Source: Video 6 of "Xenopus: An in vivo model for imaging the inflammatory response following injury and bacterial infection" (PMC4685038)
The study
The authors make sterile or bacteria-infected wounds in living, anaesthetised transgenic Xenopus laevis larvae (tadpoles) and film and track their myeloid (innate immune) cells.

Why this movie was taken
It is part of the basic description of the myeloid cell types in the larva. The animal is a lurp1:GFP/mpeg1:mCherry double transgenic, wounded in the ventral fin with a 0.3 mm biopsy punch. lurp1:GFP (green) marks most myeloid cells; mpeg1:mCherry (red) marks mainly macrophage lineages. Cells with both look yellow to orange. The authors class green-only cells as granulocyte/neutrophil-like and yellow or red cells as macrophage-like. Fluorescence is merged with transmitted light (grey). The wound is at the top right. Single panel; each time point is a flattened projection of 10 confocal planes, taken every 2 min for 3 h, starting 5 min after injury. No clock or scale bar is printed; the file repeats frames (about 90 distinct).

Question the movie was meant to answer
How do the differently labelled myeloid cells behave after a fin wound, and do they differ in timing, speed or shape?

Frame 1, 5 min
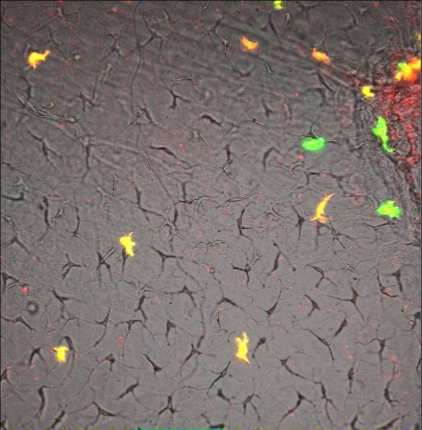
The tadpole's ventral fin is a thin, transparent tissue, two epidermal sheets enclosing loose matrix, and the dark branched cells spread through it are probably its mesenchymal fibroblasts. Myeloid cells crawl through this matrix. In wounded zebrafish larvae, a burst of hydrogen peroxide made at the wound is needed for early neutrophil recruitment (PMC3401556), and an acute neutrophil phase is followed by more sustained macrophage recruitment (PMC7604347). This double reporter lets the two groups be compared in one animal for timing, speed and shape: lurp1-only cells are classed as neutrophil-like, and cells carrying mpeg1:mCherry as macrophage-like.

Five minutes after the punch, the tissue at the wound edge is crumpled and disrupted. Its grainy mCherry-channel haze has no cell outlines, so it is probably autofluorescence from damaged tissue rather than macrophages. Macrophage-like cells already populate the fin far from the wound, most with short, irregular projections, as expected of resident cells surveying tissue; a few others lie at or near the margin. The three clear lurp1-only cells all sit on the wound side: a smooth oval one further back, a lobed one nearer, and one at the margin with a trailing or probing extension. They may be early recruits or cells that happened to be nearby; one frame cannot show which, or whether any cell is migrating.

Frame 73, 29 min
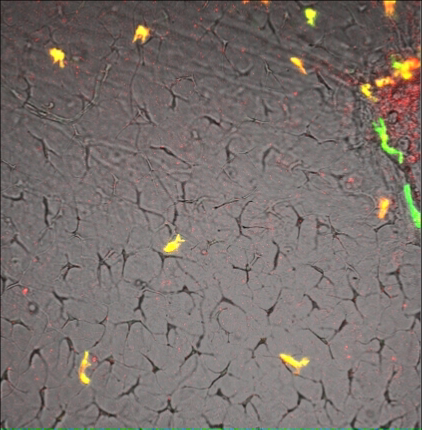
The wound is now recruiting both cell classes. The neutrophil-like cell that lay furthest back crossed to the margin in about ten minutes, met the lurp1-bright cell already there, then turned and crawled along the edge, stretching out as it went. The lobed cell also advanced to the edge and left view. The other margin cell stayed put, reshaping its projections; faint mCherry-channel signal within it makes its class less certain.

Macrophage-like cells responded over the same period, but more slowly. The nearest to the wound's lower flank covered roughly half the ground of the crawling neutrophil-like cell, with thin, changing extensions, while another joined the margin cluster. Even distant ones shifted toward the wound side, though the lowest did not head straight for it. The fibroblasts stayed in place, so this is crawling rather than tissue drift.

A spreading damage-derived attractant, probably read through actin-driven protrusion, would fit, but nothing here reports the signal. The distant macrophages are therefore motile, not simply stationary residents.

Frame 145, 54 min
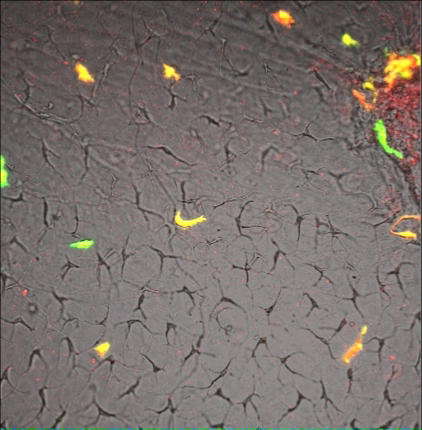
The wound is now drawing macrophage-like cells in from several directions, and the two classes differ clearly in speed. One macrophage-like cell moved down into the margin cluster by about 41 min and another reached the edge by 54 min, while more distant ones advanced broadly woundward, repeatedly reshaping between starlike, compact and crescent forms. The one already at the wound's lower flank gained no further ground but slid along the margin, thinning into an open loop where the edge leaves view.

A neutrophil-like cell entered from the far side of the fin, extended a process, reoriented, then glided as a slim, smooth spindle. It covered in about nine minutes roughly what the fastest distant macrophage-like cell covered in 25. Its path angled below the direct line to the wound, so any attractant is probably biasing its persistent crawling rather than steering it precisely.

Neutrophil-like behaviour is not uniform: the earlier edge-crawler left view, while its neighbour stayed at the margin, rounding up and stretching again. It may be engaging debris or held by local adhesion; no phagocytosis is visible.

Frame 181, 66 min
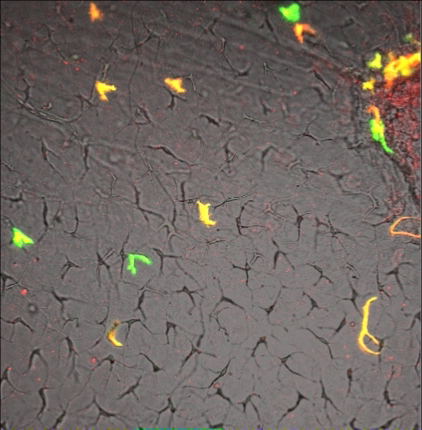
The fin is still supplying neutrophil-like cells an hour after wounding. One entered beside a macrophage-like cell above the wound at about 60 min; another slid along the far side, then turned inward by 64-66 min. The latter's bright core may contain mpeg1 signal, so its class is less certain.

The former spindle now forks into V and Y shapes as it crawls, still angling below the wound. Competing actin-rich protrusions are probably sampling routes through the matrix, with one eventually winning. It still outpaces the distant macrophage-like cells at least twofold, so the smooth spindle is a passing state rather than a class trait.

Those macrophage-like cells crept woundward at similar rates; the central one did so while changing from crescent to spiky to compact. Another, lying well below the wound, stretched a long, thin process upward, leaving a looped rear.

At the margin, a mixed-signal cell joined the cluster, and a macrophage-like cell came to overlap the lingering neutrophil-like cell. They may be touching, but the flattened depth cannot confirm contact or engulfment.

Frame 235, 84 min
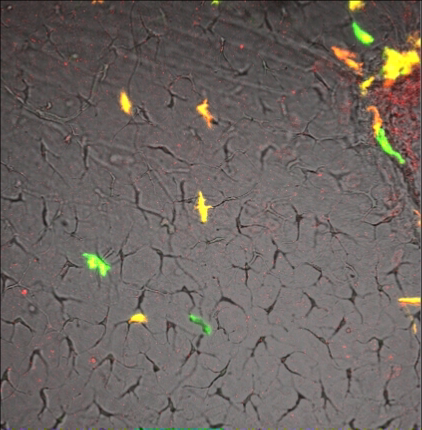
Recruitment continues, but the two classes are advancing by different means. The macrophage-like cell well below the wound shows stepwise crawling: between 69 and 72 min its looped rear collapsed and its body gathered at the upper end of the long process. Release of rear adhesion and actomyosin contraction probably drove this. It then turned sideways and began leaving view.

The forked neutrophil-like cell resolved into a single front and advanced, then after about 75 min veered away from the wound, ending little closer despite travelling far. Its fading may mean it is leaving the imaged depth. The mixed-signal cell behind it moved nearly as fast. Its bright core comes and goes, and the forked cell briefly shows one too, so this may be a neutrophil-like cell with weak mpeg1 signal or GFP bleed-through rather than a fast macrophage.

Two upper macrophage-like cells crept inward, while the central one reshaped almost in place. Two more came down in tandem from above, the leading one reaching the margin. The neutrophil-like cell beside them left view by about 71 min; one, perhaps the same, entered behind them around 81 min and neared the edge within three minutes. At the margin, the lingering neutrophil-like cell stretched along the edge, still overlapping its macrophage-like neighbour without visible engulfment.

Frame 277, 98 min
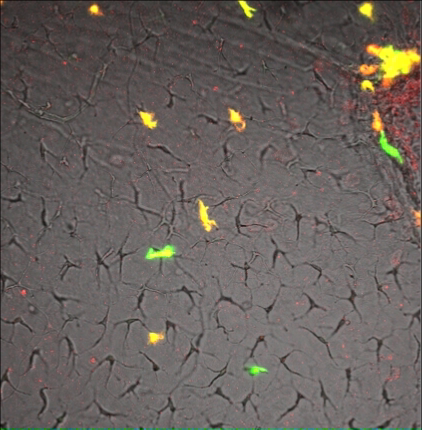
The wound cluster is now gaining both classes. The neutrophil-like cell that had entered from above reached it between 86 and 91 min, after which its lurp1-only outline could no longer be told apart from the mpeg1-positive cells, through overlap rather than any shown change of identity. The two macrophage-like cells that had travelled in tandem also drew in on the near flank, rounding as they packed against it, and by 86 min the labelled cluster in view covers nearly three times its area at 5 min. The lingering neutrophil-like cell barely moved, suggesting local retention, while its macrophage-like neighbour shortened.

Away from the wound, the mixed-signal cell covered roughly twice the ground of the upper macrophage-like cells, alternating between forked or bent and compact forms as it turned woundward. Competing protrusions followed by retraction probably drive this.

The other neutrophil-like cell kept travelling obliquely and got hardly any closer. It re-brightened by 86 min, so its earlier fading was at most a brief change of depth. A macrophage-like cell took a similar heading more slowly, perhaps reflecting matrix guidance or a weak distant cue. The central one again mostly reshaped in place, while two further labelled cells entered from above.

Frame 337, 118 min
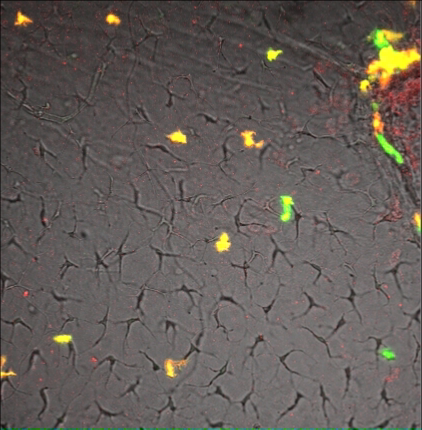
The mixed-signal cell now gives the clearest contrast in how these cells crawl. Its front met the central macrophage-like cell by about 105 min, overlapped it until 108 min and was clear by 112 min. It then turned toward the wound, alternating forked and compact shapes and covering about four times the ground of the upper macrophage-like cells. The macrophage-like cell threw out several spikes, elongated, then rounded up slightly further back. Both stayed intact, so this was passing or brief contact rather than engulfment; whether contact prompted the spikes is unclear.

The oblique neutrophil-like cell travelled as far and is now nearer the wound's lower flank. Its dimming at 101 and 115 min probably reflects brief depth changes.

At the margin, a neutrophil-like cell appeared in the fin just above the wound cluster by 108-112 min and curled down onto it alongside an arriving macrophage-like cell, while the lingering one stayed, suggesting continued retention. Recruitment remains uneven: more mpeg1-positive cells entered from the far side, one of them fast, yet the lowest macrophage-like cell moved across the fin without coming nearer the wound.

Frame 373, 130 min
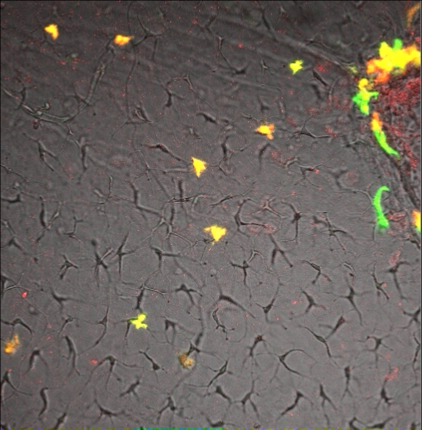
The fast mixed-signal cell has now reached the wound's lower flank. It crossed to near the margin by about 128 min, passing through spindle and forked forms, then stretched along the edge, as earlier neutrophil-like arrivals did. Tissue boundary or matrix may guide this turn, or the attractant may no longer have a clear direction there. Its apparent mpeg1 core vanished at 122-126 min, returned when it rounded, and vanished again, too fast for reporter turnover. It is therefore probably neutrophil-like, which weakens its use as evidence that speed overlaps between classes.

A better exception is an mpeg1-positive cell far below the wound, which covered about four-fifths of that distance, almost all of it toward the wound. Its mpeg1 signal is a little weaker relative to lurp1 than in the slower cells; zebrafish have wound-responsive neutrophils that carry an mpeg1 reporter (PMC7604347), so it need not be a macrophage. Other macrophage-like cells advanced more slowly, and the central one mostly reshaped. The oblique neutrophil-like cell left the field by 126 min without reaching the visible margin.

Within the cluster, a lurp1-bright cell emerged downward from about 126 min, so some cells there remain mobile, while the lingering neutrophil-like cell stayed against its macrophage-like neighbour.

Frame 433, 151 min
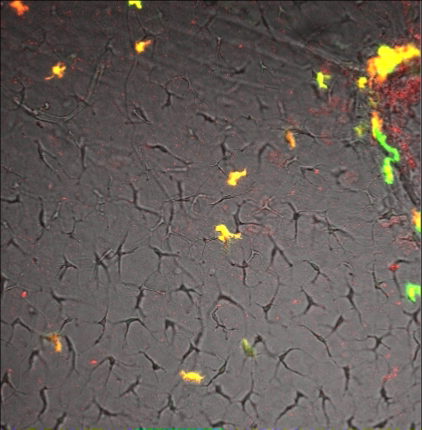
The wound margin is now retaining some neutrophil-like cells and losing others. The fast cell on the lower flank turned away, crawling further from the wound as it alternated compact and branched shapes. It may have lost the attractant direction or be resuming search; in zebrafish, neutrophils can migrate back from wounds (PMC3401556), but this cell was never clearly seen inside one.

The lurp1-bright cell leaving the cluster crawled down the margin, forked, lay parallel to the lingering neutrophil-like cell as a smooth rod by 141 min, then slowed at its lower end. Behind it, another lurp1-bright cell pushed out of the cluster's lower side at about 138-146 min and drew back by 149 min, and a dim labelled cell or fragment moved out just beyond the margin. The lingering cell and its macrophage-like neighbour held position, so retention is cell-specific and the margin itself is passable.

Macrophage-like cells kept advancing slowly. The leading one rounded, dimmed and re-elongated beside a fibroblast, probably changing depth. The fast, weakly mpeg1-positive cell far below covered roughly three times their distance. It angled below the wound, but still closed on it more than they did, until it turned downward after about 146 min.

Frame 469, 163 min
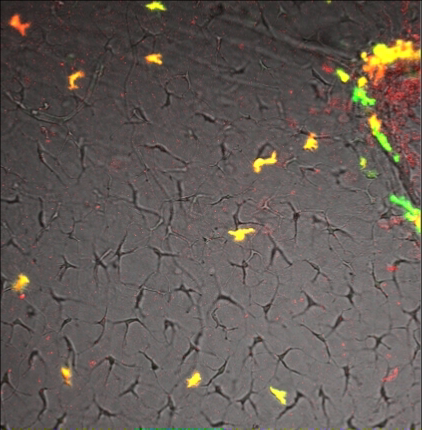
The wound cluster is now releasing neutrophil-like cells as well as drawing cells in. A second lurp1-bright cell emerged from its lower side from about 153 min, slid down as a rod, then spread into a branched shape by 159 min and slowed, as another mpeg1-positive cell drew up to the cluster's outer side. The earlier leaver resumed crawling down the margin and met an mpeg1-positive cell there by 157-159 min, later pushing a process back inward. The lingering cell still did not move, so retention is not imposed on every neutrophil-like cell at the edge.

Just outside the margin, a dim labelled cell drifted downward and appeared as separate pieces, rejoined, then separate again. It may be one cell with a thin bridge, two cells or a fragmenting cell; its faintness leaves this open.

The leading macrophage-like cells crept closer, constantly reshaping. The weakly mpeg1-positive cell far below travelled about twice as far, but across and slightly away from the wound, and its nearest macrophage-like neighbours gained no ground either, so any attractant seems weak there.

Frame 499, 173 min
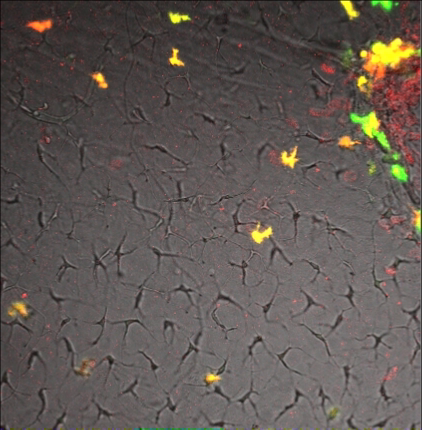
The neutrophil-like cells at the wound are now shuttling along the margin rather than simply leaving it. The earlier leaver separated from the mpeg1-positive cell with no visible engulfment, briefly curled into a ring, then reversed and crawled back up the edge, slowing below the lingering cell by 169 min. The second leaver stretched down by 168 min and came to overlap the macrophage-like neighbour, later pushing a broad process outward into the fin. The lingering cell held its place. These cells are probably searching locally, guided by the edge or by one another, although signalling between them is only a guess.

The leading macrophage-like cell went from spiky to elongated to compact and advanced about as far as the returning neutrophil-like cell, so the speed difference narrows near the margin. Those behind it advanced about half to two-thirds as far.

Recruitment or local traffic continues: a branched neutrophil-like cell and an mpeg1-positive cell appeared above the wound from 166-169 min, while the mpeg1-positive cell beside the cluster faded. Far below, the weakly mpeg1-positive cell stayed fast but skirted across the fin below the wound, and it also faded. Depth changes probably explain both.

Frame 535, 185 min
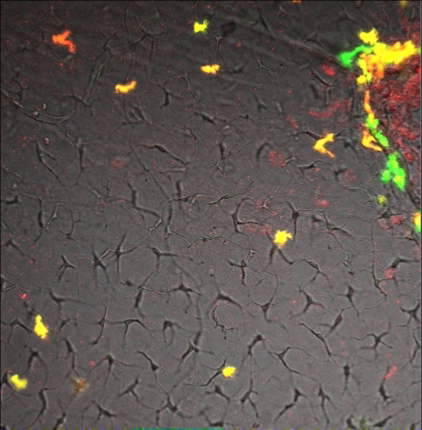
The fin is still feeding cells to the wound at three hours, while neutrophil-like cells patrol its edge. The earlier leaver crawled down to the mpeg1-positive cell by 177-179 min, then reversed. The second leaver slid down past the lingering cell to meet it by 181 min, and the two bunched into a branched clump. Mutual attraction or a shared track along the edge could explain this. Another neutrophil-like cell came down to the main cluster overlapping an mpeg1-positive cell, then skirted the cluster and pushed a broad process outward into the fin.

The lingering cell held on as the leading macrophage-like cell curled against it, although its identity is less sure after the second leaver lay alongside. An mpeg1-positive strand, probably a stretched cell, bridged the main cluster and the lingering cell's macrophage-like neighbour; engulfment is not evident.

Macrophage-like cells elsewhere crept woundward, elongating and compacting. Far below, the weakly mpeg1-positive cell, now edging nearer the wound, brightened at 177-181 min, then faded again, supporting depth change.

Overall, neutrophil-like cells are usually faster but often reverse, while macrophage-like cells advance more slowly and steadily. Shape changes too readily to separate the classes.

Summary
Wounding the fin mobilises myeloid cells to the damaged edge, probably through damage-derived attractants biasing actin-driven crawling, although the movie reports neither. At 5 min both classes are already near the wound, with more macrophage-like cells spread through the fin. By 29 min a lurp1-only, neutrophil-like cell had reached the margin in about ten minutes and crawled along it, while macrophage-like cells approached more slowly. From 41 to 118 min both classes joined a growing wound cluster. Neutrophil-like cells entering from far across the fin moved fast but angled past the wound or turned, while many macrophage-like cells advanced slowly, reshaping as they went. From 126 min lurp1-bright cells emerged from the cluster, slid along the edge and reversed, while another stayed at one spot almost throughout. At 185 min cells were still arriving, and the labelled cluster in view covered nearly four times its area at 5 min. Fibroblasts stayed in place, so tissue drift does not explain this traffic. Microbial killing, debris clearance and resolution were not seen.

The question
The movie answers it partly. Speed differs most clearly: neutrophil-like cells in open fin usually moved two to three times as fast as macrophage-like cells (29-118 min), as in injured zebrafish hearts (4.3 against 2.1 µm/min, PMC7604347). A weakly mpeg1-positive cell was also fast throughout (102-181 min), and the gap narrowed near the margin (163-173 min). Timing differs little here: both classes are near the wound at 5 min and still arriving at 185 min, although the first clear rapid arrival was neutrophil-like. Shape does not separate them: neutrophil-like cells switch between spindle, forked and compact (54-118 min), and macrophage-like cells between spiky, looped and compact. One animal, flattened depth and overlapping cells limit the answer. So does weak, flickering mCherry-channel signal in several lurp1-bright cells, which could be low mpeg1 expression or GFP bleed-through.

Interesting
First, neutrophil-like cells shuttled along the wound edge and two bunched together (126-185 min) while another stayed put. This could mean local adhesion, edge guidance or neutrophil-to-neutrophil signalling; at zebrafish wounds, neutrophils self-organise into swarms through LTB4 (PMC7372224). I am confident of the movement, not the cause. Blocking LTB4 signalling or integrins while tracking single cells would test it.

Second, fast cells homed less directly than slow ones. The oblique neutrophil-like cell passed below the wound (54-126 min), and the fast mpeg1-positive cell far below headed almost straight for it (118-130 min), then skirted across the fin without gaining ground (151-163 min), whereas the upper macrophage-like cells turned nearly all their slow movement into approach. Low, distant cells may sense little attractant, or fast cells may patrol on their own persistence. The fast cell may also be an mpeg1-positive neutrophil, a type described in zebrafish (PMC7604347). I am moderately sure; unwounded controls, directional tracking by distance, a second neutrophil marker and a hydrogen peroxide sensor would help.

Third, diffuse, roughly cell-sized patches in the mCherry channel became more extensive in the fin next to the wound from about 100 min, while fin further away showed no such increase, so a general change in contrast does not explain them. They could be stressed epidermal cells, debris or autofluorescence. I am confident of the local increase, not its cause; non-transgenic and unwounded larvae, spectral imaging and a cell-death dye would distinguish these.

